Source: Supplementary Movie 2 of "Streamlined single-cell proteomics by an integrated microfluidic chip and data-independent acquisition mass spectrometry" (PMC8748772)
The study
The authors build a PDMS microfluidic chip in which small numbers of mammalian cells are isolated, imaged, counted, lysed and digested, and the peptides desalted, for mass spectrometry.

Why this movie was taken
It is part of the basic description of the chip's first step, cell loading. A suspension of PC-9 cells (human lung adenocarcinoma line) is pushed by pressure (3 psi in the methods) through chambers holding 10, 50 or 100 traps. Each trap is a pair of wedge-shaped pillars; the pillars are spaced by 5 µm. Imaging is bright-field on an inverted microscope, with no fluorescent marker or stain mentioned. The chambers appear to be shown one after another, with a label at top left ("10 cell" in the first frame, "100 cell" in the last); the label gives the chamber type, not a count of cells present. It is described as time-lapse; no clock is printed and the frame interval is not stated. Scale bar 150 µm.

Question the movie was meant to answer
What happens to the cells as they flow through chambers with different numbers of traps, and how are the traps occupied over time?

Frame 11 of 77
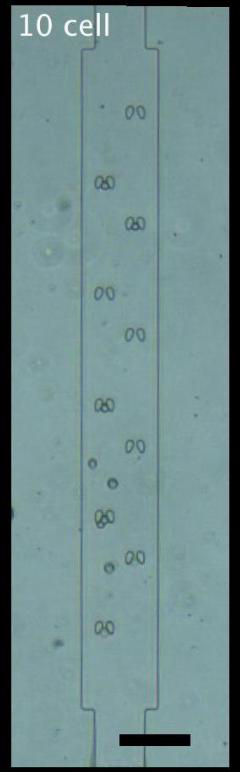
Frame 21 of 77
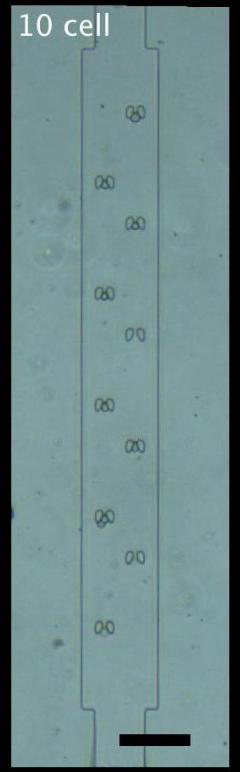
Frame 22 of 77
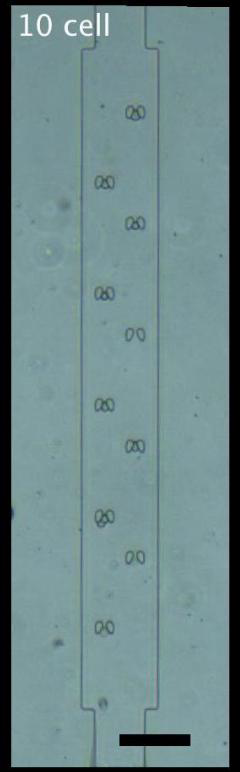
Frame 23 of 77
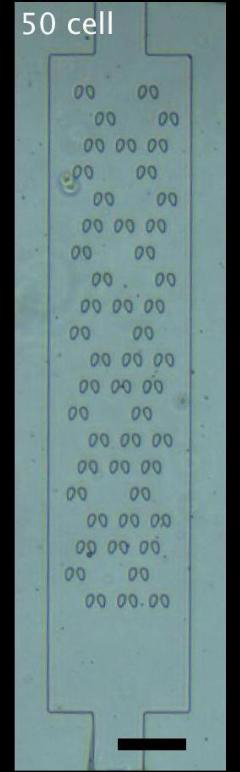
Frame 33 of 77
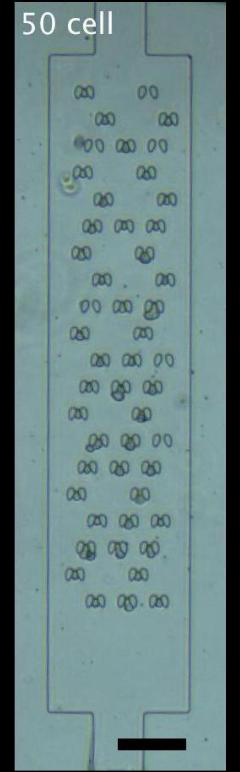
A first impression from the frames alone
One trap loses two PC-9 captives in turn, the second apparently by squeezing through the gap. Frames show the first captive lost within a frame. The second sits deep, advances toward the narrow tip, bulges on the outlet side and disappears by frame 30. A later cell that fills more of the mouth holds. Other captives under the same flow mostly hold, so either these cells were smaller or softer, or this gap is wider. Established: the nucleus usually limits passage through gaps of about 5 µm. Inference: these traps may select against soft or small cells and so bias the proteome sample.

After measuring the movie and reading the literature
One trap loses two captured cells
One of the 50 cell traps in a microfluidic chamber caught and lost two cancer cells in turn, the second after working its way to the far side of the slit over four frames, a rare leak (2 losses in about 155 scored captures) of a kind already known for such traps.

Stated first: the movie cannot test stiffness, the nucleus, the three-dimensional slit width or whether the trap leaks again, and no exit was filmed at fine time resolution. All conclusions rest on two cells in one trap.

The chip holds each cell in a wedge whose narrow end is a slit much smaller than the cell. The first reader saw one trap lose two cells, and the pixels confirm it: a cell in frame 24, none in 25, a cell in 26-29, none in 30-31, then a cell that stays. The second cell moves steadily about 9 um toward the outlet, bulges beyond the slit and is gone. Going through is much the likeliest route. The first cell's route is unknown.

Such losses are rare here. Across the three chambers I count 2 losses in about 155 scored arrivals: 2 of 50, 0 of 96 and 0 of 9. Exchanges between frames would be missed. Movie 3 shows none, but appears to be the same 10-trap recording.

The reader suggested small or soft cells, or a wide gap. Seen from above, the slit is not wide: about 4.3 um clear against a median of 5.2, with 2.2 um pixels. Size has mixed support. Compared at the same depth, the second lost cell had a smaller footprint (64 px) than the only three comparable captives (85, 114 and 132 px), all of which held. The first lost cell (81 px) was unremarkable among 17 captives that held (71-161 px). Eleven held captives had at some time a footprint as small as the first cell's. The cell that finally stayed was about twice the size of the second and sat at the mouth.

Both losses fell at the same 1 of 50 traps. That favours a local fault not visible from above, such as a pillar not sealed to the glass, at about 40%, close to the 45% I give to cell size or softness alone. The two may act together.

The paper counts only final occupancy and does not mention lost captives in the text, figures and supplements I examined. Its authors told reviewers that a 5 um vent captures cells larger than 5 um.

The behaviour is known. PMC6187321 states that pressure can squeeze captured tumour cells through a trap, causing loss, and PMC10538085 models the critical pressure as rising with the square of the cell-to-gap ratio. What is left as new is one instance in PC-9 cells. The suggested proteome bias is not supported: losses were about 1%, small-looking captives mostly held, and smaller MEC-1 cells (mean 10.16 um) were also trapped. The observation is real and ordinary.

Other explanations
(1) Local fault of this trap not visible from above (tapered wall, pillar not sealed to glass, locally stronger flow): about 40%, and compatible with the best reading. For: both losses fall at the same 1 of 50 traps (1 in 50 by chance if sites were equal), at least 11 similarly small-looking captives elsewhere held, and the first lost cell was not unusually small. Against: slit not visibly wide; the third cell held for 15 frames, though it was larger.
(2) The captive backed out of the mouth and went round: under 5% for the second (moved the other way); about 25% for the first, unresolved.
(3) Pressure pulse or knock from a passing cell: about 10%. Against: other deep captives, traps 12 and 22, hold in the same frames at about -1.7 px; the slow second exit spans four frames.
(4) Artefact, splice, drift: under 2%; neighbours unchanged, drift 0.5 px or less.
(5) Lysis in place: under 5%; no remnant seen, untested.

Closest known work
PMC6187321 (opened), nearest: flow-restricted trap array; 'excessive pressure can squeeze the captured tumor cell through the trap, leading to cell loss'; smallest captured and largest lost cell were both 15 um; small deformable leukocytes squeeze through more. Same: captive tumour cells lost through the trap. Different: trap shape, LM2 MDA-MB-231 cells, a size-resolved result. Left as new here: only an instance in PC-9 cells and this chip. PMC10538085 (opened): critical pressure for passage between posts = 0.027*E*(a/g)^2, so small or soft cells pass first; different post shape. PMC6187229 (opened): cell deformation lets cells move into trap slits, and oversize machining lets extra cells in. Not opened, openings only: PMC8952688, PMC6445139, PMC4070438.

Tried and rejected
Wider slit: not found within about 1 um. More losses: six events were flagged; two are the ones reported, one is a free cell beside a pillar, three are a threshold-level background at one empty trap. 'Both lost cells were unusually small': my first, unmatched footprint comparison favoured it; depth matching keeps it for the second cell against only three comparison traps and removes it for the first. Tracing lost cells to the next trap in the column (y=387, x=121): it gained a cell in frame 25 and one at its mouth in frame 30, but 10 cells arrived in the first interval and a free cell was nearby in frame 29, so no identity can be assigned. Single-frame upward jumps at other traps were not followed by a loss; they fit passing or added cells. First looked in the downstream (top) half by mistake.

